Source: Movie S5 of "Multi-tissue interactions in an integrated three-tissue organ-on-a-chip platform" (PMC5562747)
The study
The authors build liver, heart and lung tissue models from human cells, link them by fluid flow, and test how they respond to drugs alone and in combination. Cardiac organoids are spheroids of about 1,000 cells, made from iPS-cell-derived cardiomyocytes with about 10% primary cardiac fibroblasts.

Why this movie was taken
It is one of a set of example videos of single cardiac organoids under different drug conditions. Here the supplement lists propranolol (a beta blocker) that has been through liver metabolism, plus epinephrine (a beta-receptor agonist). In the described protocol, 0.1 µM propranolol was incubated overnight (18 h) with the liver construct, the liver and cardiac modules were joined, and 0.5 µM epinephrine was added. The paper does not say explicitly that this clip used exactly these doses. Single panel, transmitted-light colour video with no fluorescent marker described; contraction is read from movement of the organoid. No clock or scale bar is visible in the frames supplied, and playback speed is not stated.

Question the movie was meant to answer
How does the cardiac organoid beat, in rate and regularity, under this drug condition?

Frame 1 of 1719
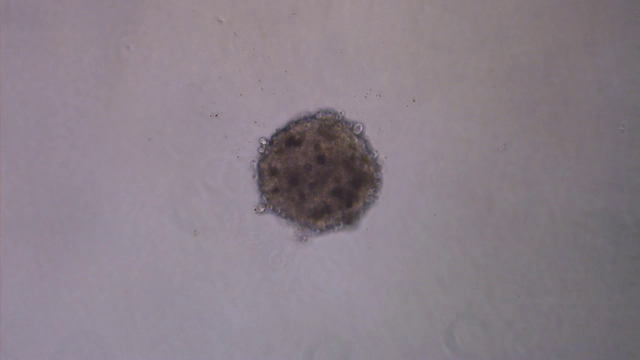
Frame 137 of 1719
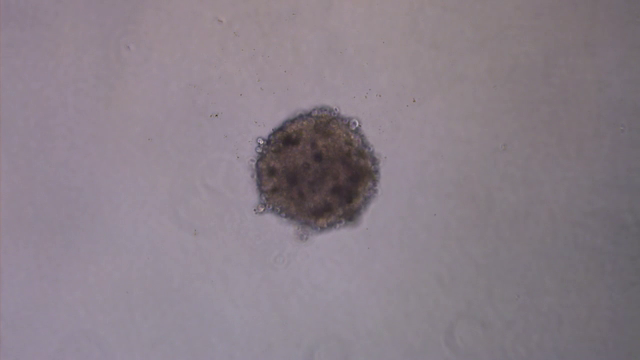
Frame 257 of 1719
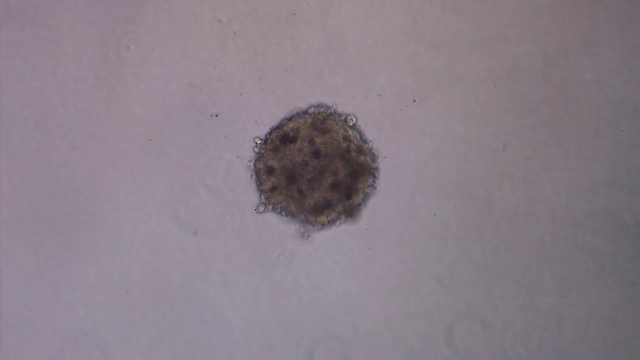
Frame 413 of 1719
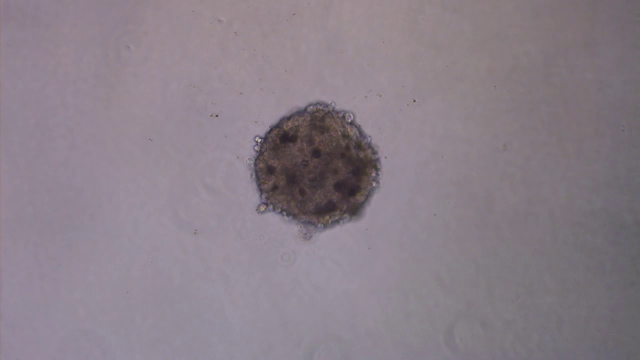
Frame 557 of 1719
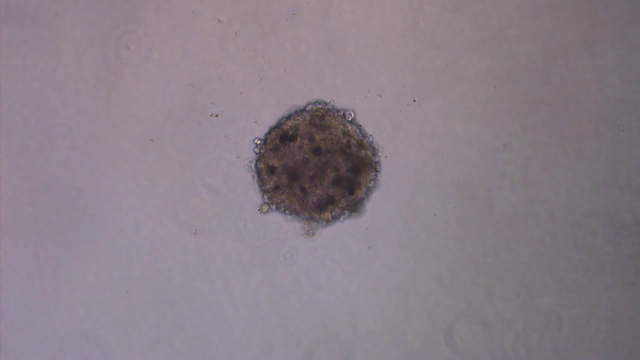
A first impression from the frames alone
A seemingly detached body turns with the organoid as if linked to it. Across the contact sheets this ring-like body creeps toward the right by very roughly a tenth of the organoid's diameter up to about frame 700, then stays put. The organoid's own slow turning follows the same course and stops at about the same time, while nearby specks stay still. By eye the body moves about twice as far as the rim cells nearer the organoid, as a rigid link turning with the tissue would require. No link is seen. It could be a transparent matrix or protein strand, a surrounding gel turning with the tissue, or entrained fluid. A contracting tissue that drags its surroundings out to this distance would change how drift and beat load are read. Positions were estimated by eye, and the body is too faint to follow in some frames.

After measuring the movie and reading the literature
Detached-looking specks turn and twitch with beating organoid
In one movie, a faint body that seems to float clear of a beating mini-heart shifts at every one of 17 measured beats and turns with the tissue almost as if fixed to it for the first two thirds of the recording, which suggests an unseen, slightly springy attachment, although it follows poorly when the tissue later turns back.

A cardiac organoid in this clip turns slowly while it beats. Outside it, in what looks like clear medium, lies a faint ringed body that the first reader thought was linked to the tissue.

What speaks against a firm link comes first. After frame 697 the organoid turns back and the body follows only about 40% of the way. In those 6 beats a weak-coupling model fits better than a rigid one. The body also creeps between early beats, when the tissue hardly turns, and lags late in each contraction. The effect repeats in 0 of 2 testable movies. No link is visible. Refocusing, staining and tracer beads, the decisive tests, cannot be done here.

The motion itself is real. Up to frame 697, interior marks alone give a turn of about 9 degrees, and extending that motion outward predicts the body's path to 0.57 px rms; a fluid-like rotation gain of 0.28 gives about 3 px. Static objects, some at similar distance, stay put. The body twitches in 17 of 17 beats, against 2 of 119 measurements on seven static controls. Over the first 11 beats its sideways steps correlate 0.85 with those predicted from the tissue (permutation p = 0.0007); over all beats the direction agrees in 15 of 17.

The body is not quite alone. Averaging in the organoid's frame brings out faint neighbours. Three were measured, one uncertain because it is close to the bright halo; they twitch in 13, 15 and 15 of 17 beats. The zone lies mainly below and to the lower left. Plain tracking missed the faint cluster's motion, so these neighbours are weaker evidence.

My reading, at about 65%, is a small group of loose cells or debris held by transparent, yielding material. Slack or viscoelastic behaviour would explain lag, creep and incomplete return, but I infer this after the fact. Dragged fluid remains the main rival because of the late frames. Tissue-made matrix, leftover fibrin-gelatin and sticky debris cannot be separated.

The paper describes immobilised organoids read by moving pixels. Nothing about turning or outlying bodies was found in its searched text, Fig. 3 or Supplementary Figs 4-6. The nearest opened paper, PMC5618030, uses the same readout without reporting this. What remains new is small: one organoid whose turning accumulates mainly beat by beat early on (-7.5 degrees in steps, -0.2 within rests) and carries outlying material. That drift affects the published moving-pixel counts is untested. No drug effect is claimed.

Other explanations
1. Fluid dragged by the turning, beating organoid (about 13%). For: fits better after frame 697 (rms 0.37-0.38 against 0.66 px); instant response; height unknown; and S3 shows weakly coupled free bodies. Against: ideal unbounded rotation gives gain 0.28 at this distance (standard theory); before frame 697 this fits badly (3.0 against 0.57 px). No tracer at the body's height to test it directly.

2. Surrounding fibrin-gelatin gel turning as a whole (about 8%). For: the protocol embeds organoids in gel. Against: a uniform elastic gel decays in the same way (0.28); other sectors show only fixed texture, though that texture may be on the floor. A local gel lump fixed to the tissue is part of the best explanation.

3. Coincident bulk flow or free drift (about 7%). For: 2.98 px of creep in x between early beats without organoid rotation. Against: twitch in 17 of 17 beats and early per-beat step correlation, permutation p = 0.0007.

4. A thin cell process carrying one cell (about 5%). Against: several bodies share the motion.

5. Optical ghost, dust or tracking bias (about 2%). Against: body and bottom rim cell twitch in different directions (0.96,0.21 and 0.01,1.11 px); static controls are near zero with the same measurement.

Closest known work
Nearest opened: PMC5618030 (passages), related cardiac organoids, same moving-pixel method, fibrin-gelatin immobilisation, resting-phase reference frame. Same: system and readout. Different: no turning organoid or co-moving outlying body in the passages found. PMC8313529 (opened, passages): beating cardiac spheroids between plates; mechanical transmission, but nothing found on rotation or tethered bodies. Not opened: PMC11069407, glioblastoma spheroids displacing collagen, no beating; PMC6895104, image correlation for beating cardiomyocytes. Left as new: only the single-movie measurement that outlying bodies step and twitch with a beating organoid. Seven searches found no direct precedent; titles and abstracts only.

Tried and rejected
Template tracking was biased by fixed texture (NCC down to 0.33; no net motion at the faint cluster), so a calibrated background-cancelling difference measure was used. The windowed injection in a check recovered only about 70% and was replaced. Affine motion did not clearly improve on rigid. Adding beat expansion overshot in y. The earlier regression giving rotation gain 1.00 and translation 0.38 was poorly conditioned; replaced by the two-axis model comparison. The pooled step correlation of 0.93 mixes two epochs with opposite drift, so epochs are now given separately. The sensor-dust check with late frames was uninformative. No strand seen in the organoid-frame average. S4's sector map is insensitive because the turn is small.

